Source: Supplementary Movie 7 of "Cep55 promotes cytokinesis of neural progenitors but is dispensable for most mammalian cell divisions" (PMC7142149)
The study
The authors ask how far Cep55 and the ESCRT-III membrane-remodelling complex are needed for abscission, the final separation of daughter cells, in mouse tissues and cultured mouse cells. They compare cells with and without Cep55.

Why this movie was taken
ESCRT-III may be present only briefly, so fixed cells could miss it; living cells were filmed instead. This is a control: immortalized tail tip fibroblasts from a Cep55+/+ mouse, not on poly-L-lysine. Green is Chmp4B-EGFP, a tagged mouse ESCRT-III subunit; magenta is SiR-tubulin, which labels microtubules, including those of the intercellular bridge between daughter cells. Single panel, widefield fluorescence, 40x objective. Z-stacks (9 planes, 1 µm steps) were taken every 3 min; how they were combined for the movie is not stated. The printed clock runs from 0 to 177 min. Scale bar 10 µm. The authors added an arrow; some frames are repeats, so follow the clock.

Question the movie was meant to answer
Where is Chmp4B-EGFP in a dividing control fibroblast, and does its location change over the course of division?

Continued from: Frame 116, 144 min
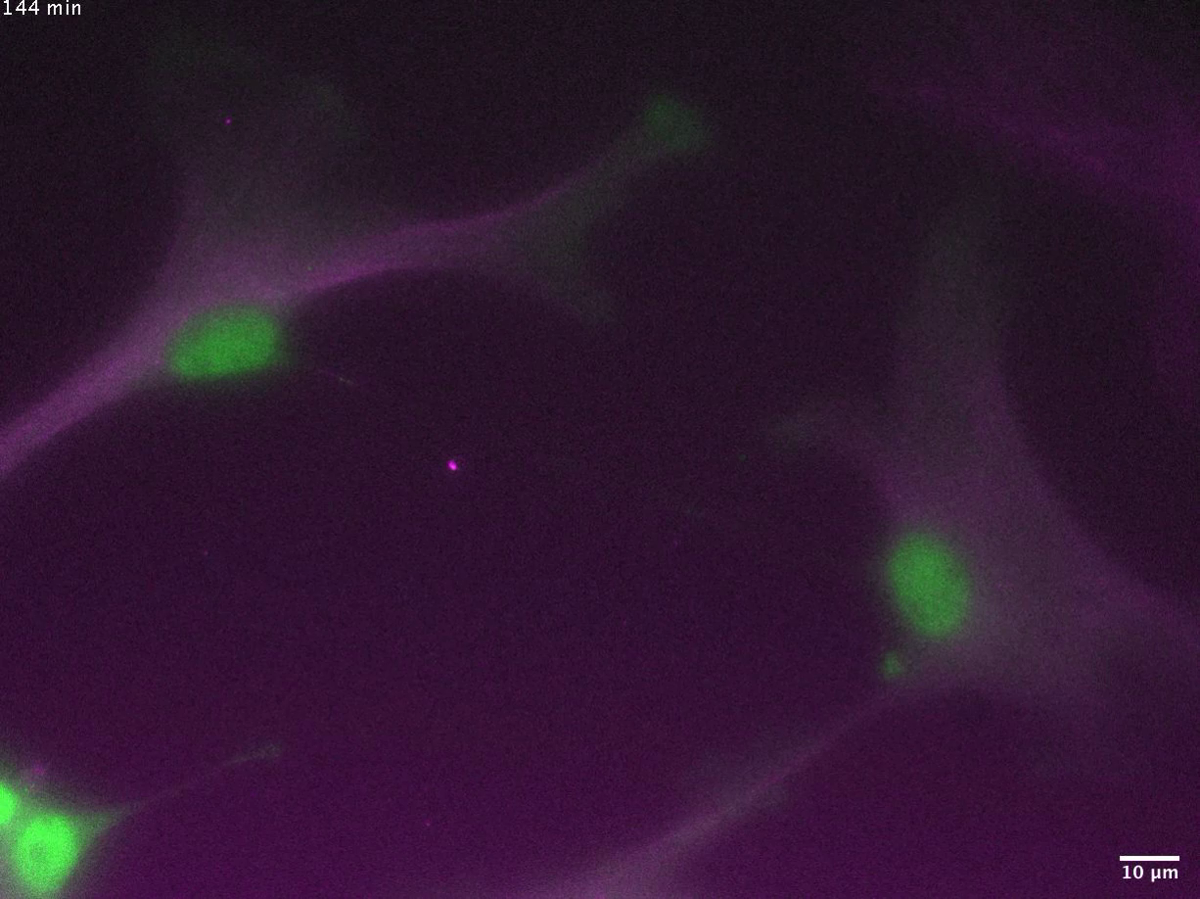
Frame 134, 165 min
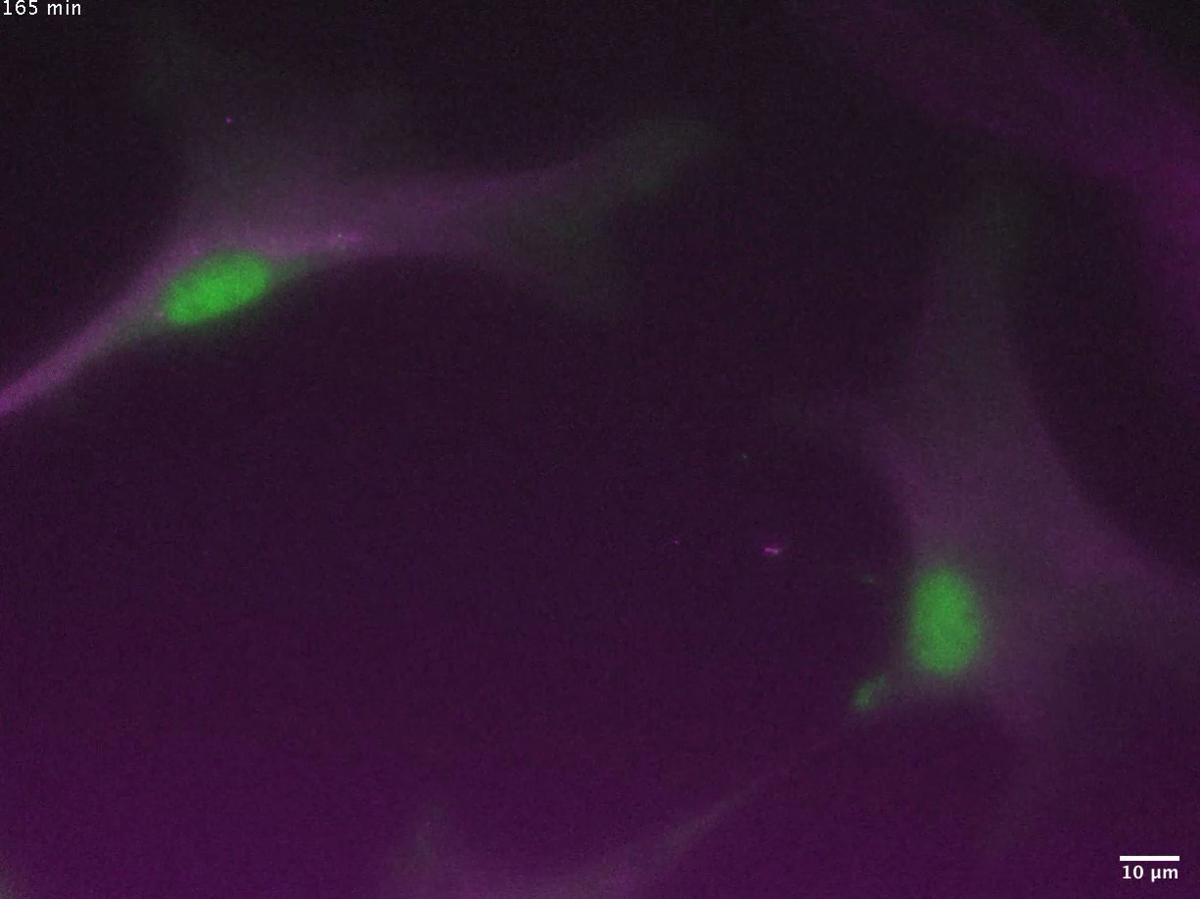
The daughters have probably completed the first cut of abscission between 156 and 159 min, on the near daughter's side. Before it, SiR-tubulin on the near side of the Chmp4B-EGFP focus is lost: it is present at 150 min, weak at 153 min and absent by 156 min, when the focus caps the near end of a short tubulin segment. In HeLa cells too, bridge microtubules are cut before the membrane (PMC10908825). By 159 min the tubulin segment lies on the far daughter's side of the gap, a recoil of about 70 µm. The Chmp4B-containing swelling on the far arm recoils with it, from about 40 to 17 µm from the far nucleus, which identifies both as the retracted bridge rather than drifting debris.

The nuclei stay about 125 µm apart until 156 min, reach about 131 µm by 159 min and 134 µm by 165 min, while the near nucleus slims along its cell's axis. Both fit sudden release of tension, so pulling may have helped break the thread.

The membrane cut itself is unresolved. ESCRT-III was present for about 50 min beforehand and stays afterward: the remnant carries a Chmp4B focus, at its near-daughter end at 159 min and its opposite end by 162 min, probably because it rotated; redistribution to the other side is also possible.

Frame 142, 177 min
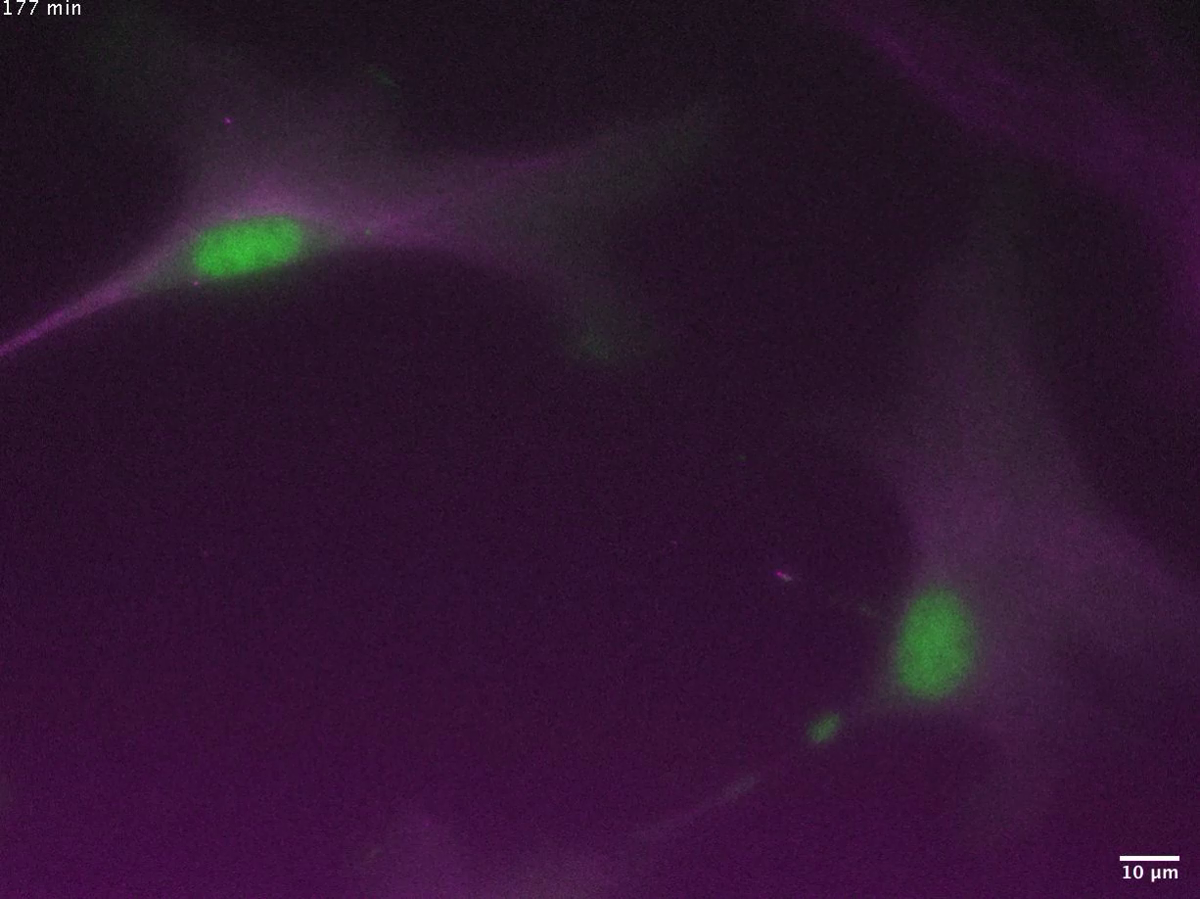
The daughters now behave as separate cells, supporting abscission at 156–159 min. Their nuclei stay about 132–134 µm apart, so the abrupt gain at that time was not just steady migration. The midbody remnant keeps its SiR-tubulin, moves about 5 µm with the far daughter and ends roughly 3 µm nearer its nucleus. It therefore probably remains tethered by the retracted Chmp4B-containing strand; engulfment or shedding is not shown.

The near daughter's nucleus shifts about 9 µm as its tubulin-rich tail narrows and one protrusion extends back toward the gap, probably under tension between adhesions. The far daughter's Chmp4B-rich clump becomes compact and moves about 5 µm farther from the nucleus along a thin strand, fitting trailing cytoplasm.

Chmp4B-EGFP is concentrated in both nuclei, and a focus also persists on the remnant through 177 min, at the end facing the far daughter. In this fibroblast it concentrates late at the bridge, from 105 min, and is carried off with the remnant rather than dispersing at the cut. In HeLa cells, CHMP4B in remnants exchanges little, unlike the dynamic pool before abscission (PMC10390626), so this could be leftover polymer; a second cut still to come on the far side is also possible.

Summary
A dividing fibroblast converts its spindle midzone into a microtubule-filled bridge, and a late membrane-cutting step then separates the daughters. This cell was in metaphase at 0 min and anaphase by 6 min, and it furrowed at 9–12 min. Its midzone narrowed into a probable early bridge by 18 min, which was then hidden while the daughters pivoted. They respread from 33 min and exposed the bridge at 36–48 min. Migrating apart, they stretched it into a barely visible thread, marked by a tubulin segment toward the near daughter and a Chmp4B-containing swelling on the far half, their nuclei going from about 27 µm to more than 120 µm apart.

Chmp4B-EGFP stayed diffuse, and later mainly nuclear, until a focus appeared on the tubulin segment at 105 min, probably at or beside the midbody. By 156 min microtubules had gone from the near side of the focus. Between 156 and 159 min the tubulin segment and the far swelling recoiled to the far daughter and the nuclei moved abruptly apart. Together these suggest abscission on the near daughter's side, about 2.5 h after furrowing. The remnant stayed near the far daughter, still carrying Chmp4B, through 177 min.

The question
The movie largely answers this. Chmp4B-EGFP does change location: it is diffuse in mitosis and furrowing (0–24 min), and no focus is distinguishable on the tubulin segment through 102 min. A compact focus then lies on it from 105 to 156 min, brightest at about 117–126 min. It is not lost at the cut: a focus travels with the remnant and remains through 177 min. Recruitment is therefore late but, once started, lasts at least 72 min. Its position relative to the midbody centre, whether it switches sides after the cut and the cut itself are unresolved. Early saturation, the nearly invisible thread and 3 min sampling limit the negatives. In the paper's Cep55-/- movie a bright tubulin bar shows no comparable focus, but single cells cannot show whether Cep55 is required.

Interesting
First, recruitment came about 96 min after furrowing, once the bridge exceeded 100 µm and separation had slowed. In HeLa cells bridge tension inhibits ESCRT-III assembly and abscission (PMC9730121), whereas human fibroblasts can also rupture the bridge by traction (PMC5823655). Here the recoil shows tension at the cut, so ESCRT-III and pulling may both have contributed. This is a guess from one cell; confining daughters on micropatterns, or relaxing the bridge by laser-cutting one daughter's adhesions, would test it.

Second, the remnant recoiled about 70 µm and stayed with the far daughter, suggesting a one-sided cut and unequal inheritance. I am fairly confident, since the far-arm swelling recoiled with it and it carries Chmp4B, as the remnant does in the paper's second control movie. Imaging MKLP1 or Citron kinase with a membrane marker for many hours would show whether a second cut follows and whether the remnant is engulfed or shed.

Third, the neighbour is probably binucleate and bright with Chmp4B-EGFP. It may have failed cytokinesis spontaneously, through immortalization, or because excess tagged ESCRT-III interferes; cell fusion is also possible. The cause is unknown. Comparing binucleation across expression levels, in untagged parental cells and with endogenous tagging would separate these.

